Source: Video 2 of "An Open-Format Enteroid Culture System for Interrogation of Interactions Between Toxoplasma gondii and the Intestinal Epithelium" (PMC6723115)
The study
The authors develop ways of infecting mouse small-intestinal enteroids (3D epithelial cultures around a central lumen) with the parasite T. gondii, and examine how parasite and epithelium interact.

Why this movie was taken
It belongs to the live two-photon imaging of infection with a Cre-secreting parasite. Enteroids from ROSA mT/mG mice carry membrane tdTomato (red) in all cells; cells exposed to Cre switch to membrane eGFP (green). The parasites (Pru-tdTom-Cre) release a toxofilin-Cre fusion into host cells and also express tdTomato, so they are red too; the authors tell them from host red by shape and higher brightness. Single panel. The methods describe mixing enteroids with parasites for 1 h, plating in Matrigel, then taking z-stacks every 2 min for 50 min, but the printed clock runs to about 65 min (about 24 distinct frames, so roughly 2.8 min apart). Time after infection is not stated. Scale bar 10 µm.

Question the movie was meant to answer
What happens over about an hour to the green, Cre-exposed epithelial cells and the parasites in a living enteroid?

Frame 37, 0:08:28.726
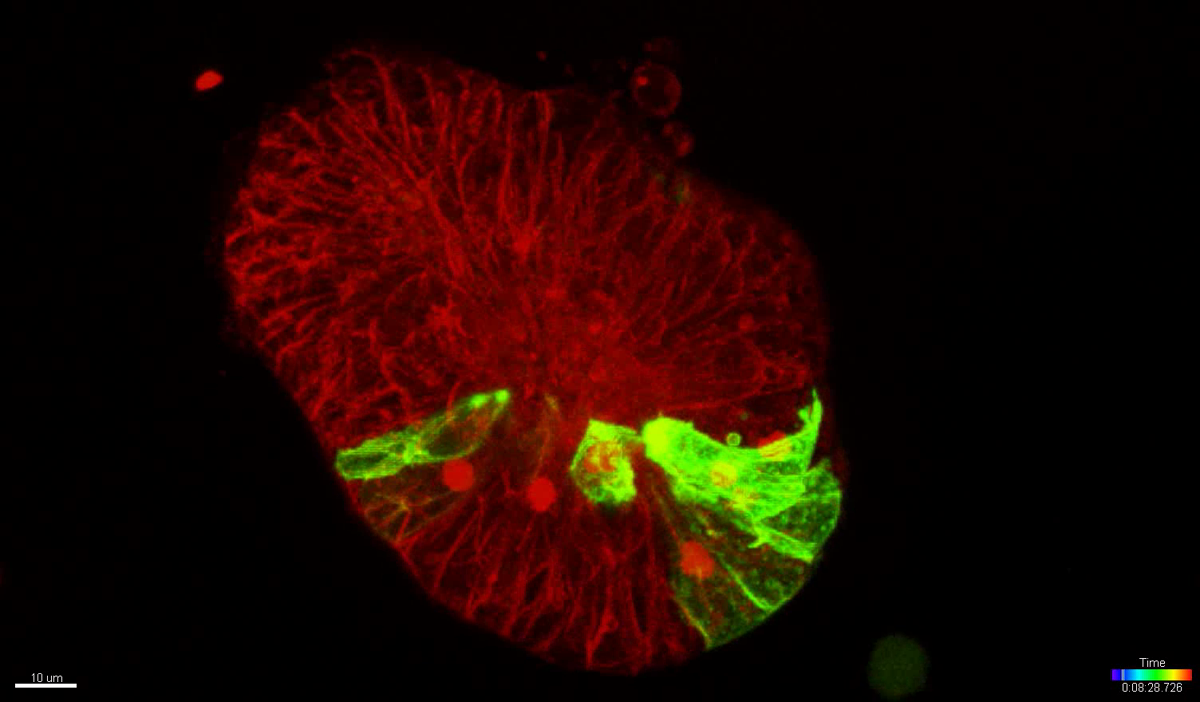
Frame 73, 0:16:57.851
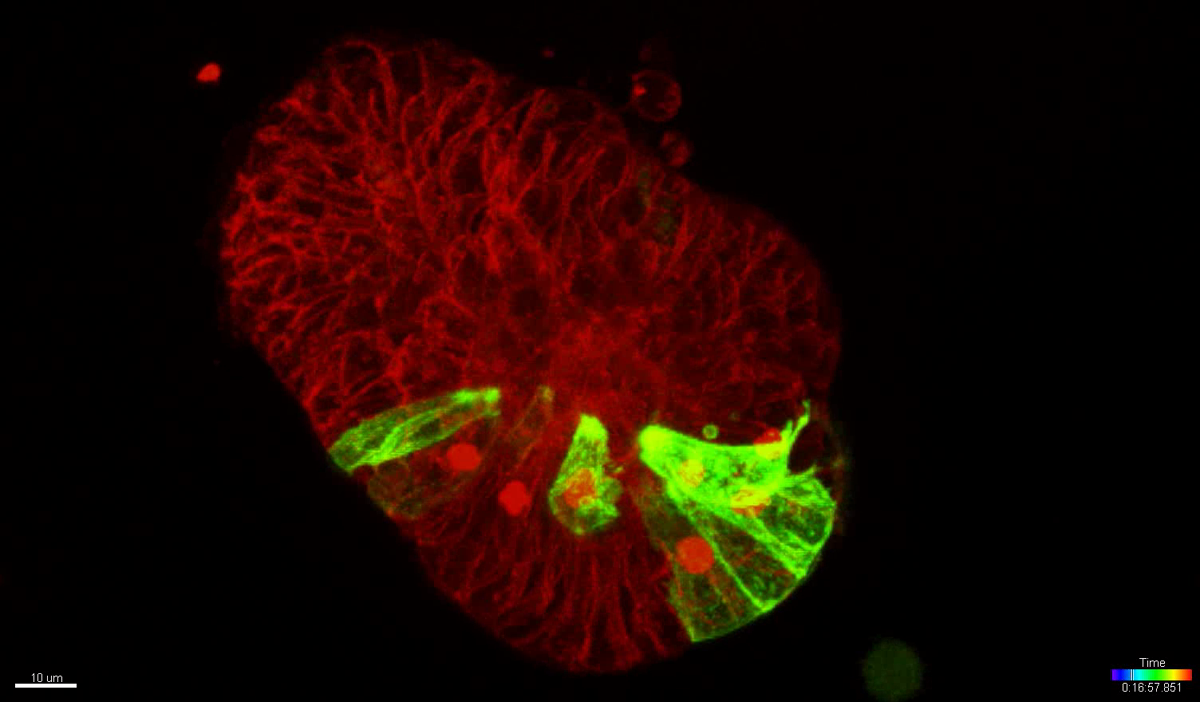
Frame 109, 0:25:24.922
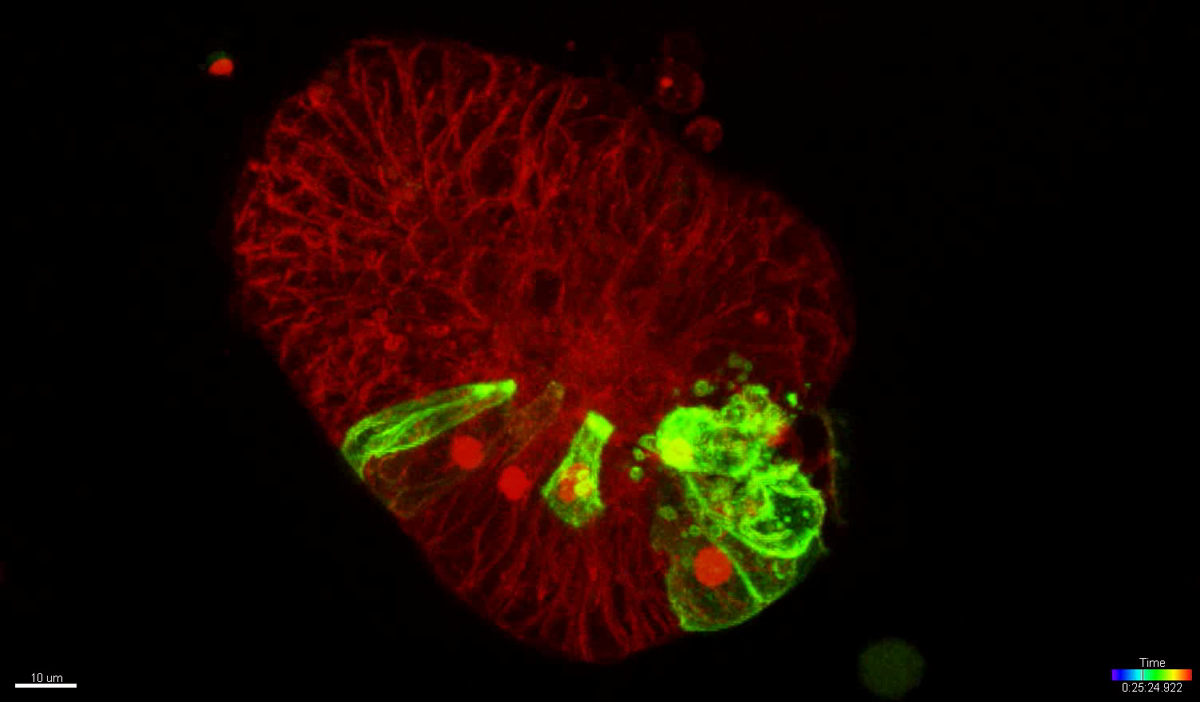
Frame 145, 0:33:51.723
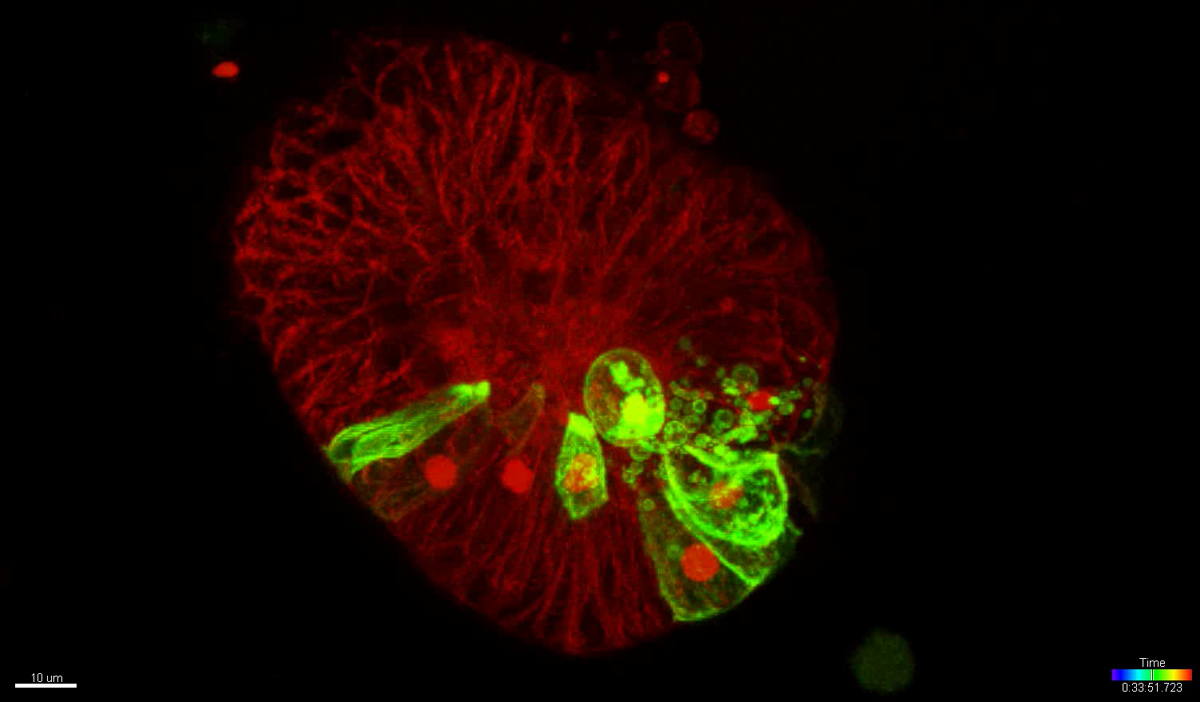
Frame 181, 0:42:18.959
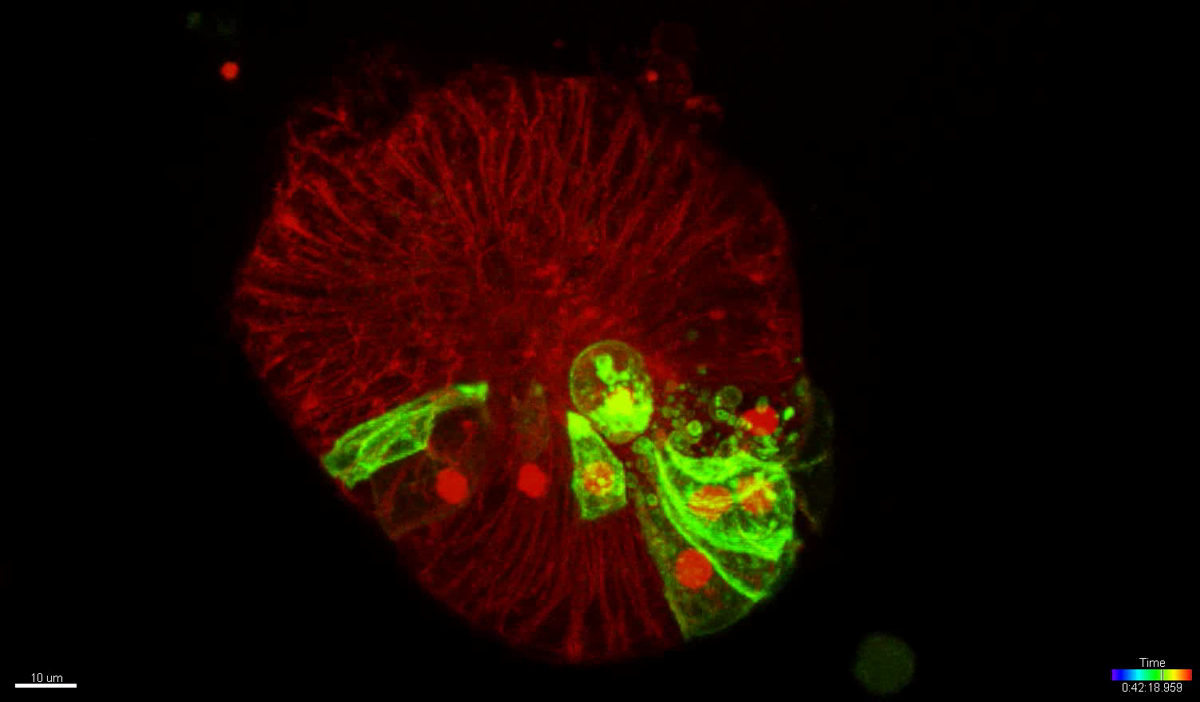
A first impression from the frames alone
One dying enterocyte breaks down in two ways: the luminal end balloons while the rest becomes small rings. Frames show the sheet contracting, then the luminal end inflating into a single thin-walled sac of about 13 by 15 µm between frames 109 and 135, while the rest of the cell becomes ring-shaped vesicles of about 1-4 µm. Known: enterocyte apical and basolateral cortices differ in actin and attachments; blebbing fits apoptosis and smooth ballooning fits lytic death. Inference: the two membrane domains may fail differently, or two death programmes may run in sequence in one infected cell. The notes record both remnants but do not ask whether polarity assigns their fates.

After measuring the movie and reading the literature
A dying infected gut cell blebs, then balloons
In one event, green membrane around a parasite-infected gut cell contracts towards the gut cavity, sheds small bubbles and then swells into a thin-walled sac that probably holds the shrunken cell body and its parasites, not just the cell's cavity-facing end.

The tests this idea most needs cannot be run: there are no apical or basolateral markers, death reporters, depth data or control movies. This is one event in one enteroid, and Video 1 has no green cells to compare.

The event is real. The movie holds 24 images at steady steps. The brightest green mass is elongated until about 17 minutes, compact by 20, has shed rings by 23-25, and shows a thin-walled sac from 28 minutes to the end. The sac is roughly 12-13 by 17 µm, from an unstable fit.

The polarity reading is not supported. If only the apical membrane had inflated, the body should have stayed behind. Instead, a parasite-like red body begins 13-17 µm from the luminal outline and lies within 3-4 µm of it by 20-23 minutes, before the sac. It also separates from a second red body, from 10.6 to 18.0 µm, over that time. A red-dominant body is later in or over the sac, beyond 200 host-tissue controls at most times tested. Some early rings lie on the luminal side.

Several measurements weaken this. The reference vacuoles move: registration error reaches 9.2 µm at 19.7 minutes, more than the red body's 8.0 µm shift, which exceeds the error clearly only from 25.4 minutes (10.4 against 6.0). The red signal is nearly hidden by saturated green from 20 to 28 minutes and weak at 39.5 and 59.2, so its identity rests on continuity. A ring detector failed its control, and particle counts barely rose.

One cell is not proven. The second red body stays near the rings while the first moves, so two overlapping cells with different ends is a serious rival.

The likeliest explanation is ordinary: extrusion of a dying infected cell, with blebbing followed by swelling. That order is known in macrophages, its molecular basis is disputed, and Salmonella-injected enteroid cells also shrink, bleb and leave. Cause is untested; Cre and light can both injure enteroids.

The authors already call this extrusion of an infected cell. The text searched does not mention rings or a balloon, and Figures 1-3 and Supplementary Figures 1-3 do not show this event. What is left is a single example of a known sequence around a T. gondii-infected enterocyte. Sparse labelling with domain markers and a permeability dye, plus Cre-only and light controls, would decide.

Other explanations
(1) Two adjacent green cells with two fates, V1's becoming the sac and V2's the rings: about 30%. FOR: two red bodies end near the two remnants; V2 hardly moves while V1 does; cells overlap. AGAINST: the mass looks continuous while contracting, though saturation would hide a border; V2 pokes beyond the green from 8.5 min and may be in another cell or plane.
(2) Polarity assigns fates (first reader): about 9%. FOR: the sac is luminal and most rings lie behind it. AGAINST: the body compacts before the sac; rings also appear luminally; a red body is in or over the sac. Untested: no domain marker.
(3) Artefact: about 3%. AGAINST: steady cadence; the sac lasts 14 of 14 images from 28.2 min.
Cause is separate and untested: infection, Cre, light or handling.

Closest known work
Nearest for the event: PMC6723115 (source, opened): this same event reported as extrusion; rings-then-balloon not described.
Nearest for the morphology: PMC5216131 (opened, passages): GSDME-expressing macrophages bleb, then balloon; knockouts only fragment. Same order in single cells; differs in cell type, trigger and lack of epithelium.
PMC6288192 (opened, passages): GSDME does not limit disassembly in Jurkat and THP-1 cells, so shape does not identify mechanism.
PMC11057982 (opened, passages): Salmonella-injected enteroid cells shrink, bleb and are expelled; no balloon in passages read.
PMC8805028 (opened, passages): prompt extrusion of Salmonella-targeted enterocytes.
PMC6224566 (opened, passages): Src cells split into a larger apical and smaller basal part during extrusion; not blebs versus balloon.
PMC9332190, PMC11567556 (opened, passages): Cre and light injury in enteroids. PMC10066035 (abstract only): extrusion of EV-A71-infected cells.
Left as new: one example of the sequence around a T. gondii-infected enterocyte.

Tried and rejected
Ring detector failed its control: 9-15 'rings' in intact green cells; counts not used. Isolated-particle counts rose only modestly (5-14 before 19.7 min, 10-21 after 30 min, with dim-cell texture and edges included), so ring number is not claimed. Balloon fits unstable; no growth rate claimed. One-versus-two-cell test at raised threshold undecided. V1 distance to one 'stationary' vacuole withdrawn as sole evidence, because that vacuole is itself the worst-fitting reference. Red alone cannot identify a parasite under saturated green, since the parasite-free tip reads R about 183.

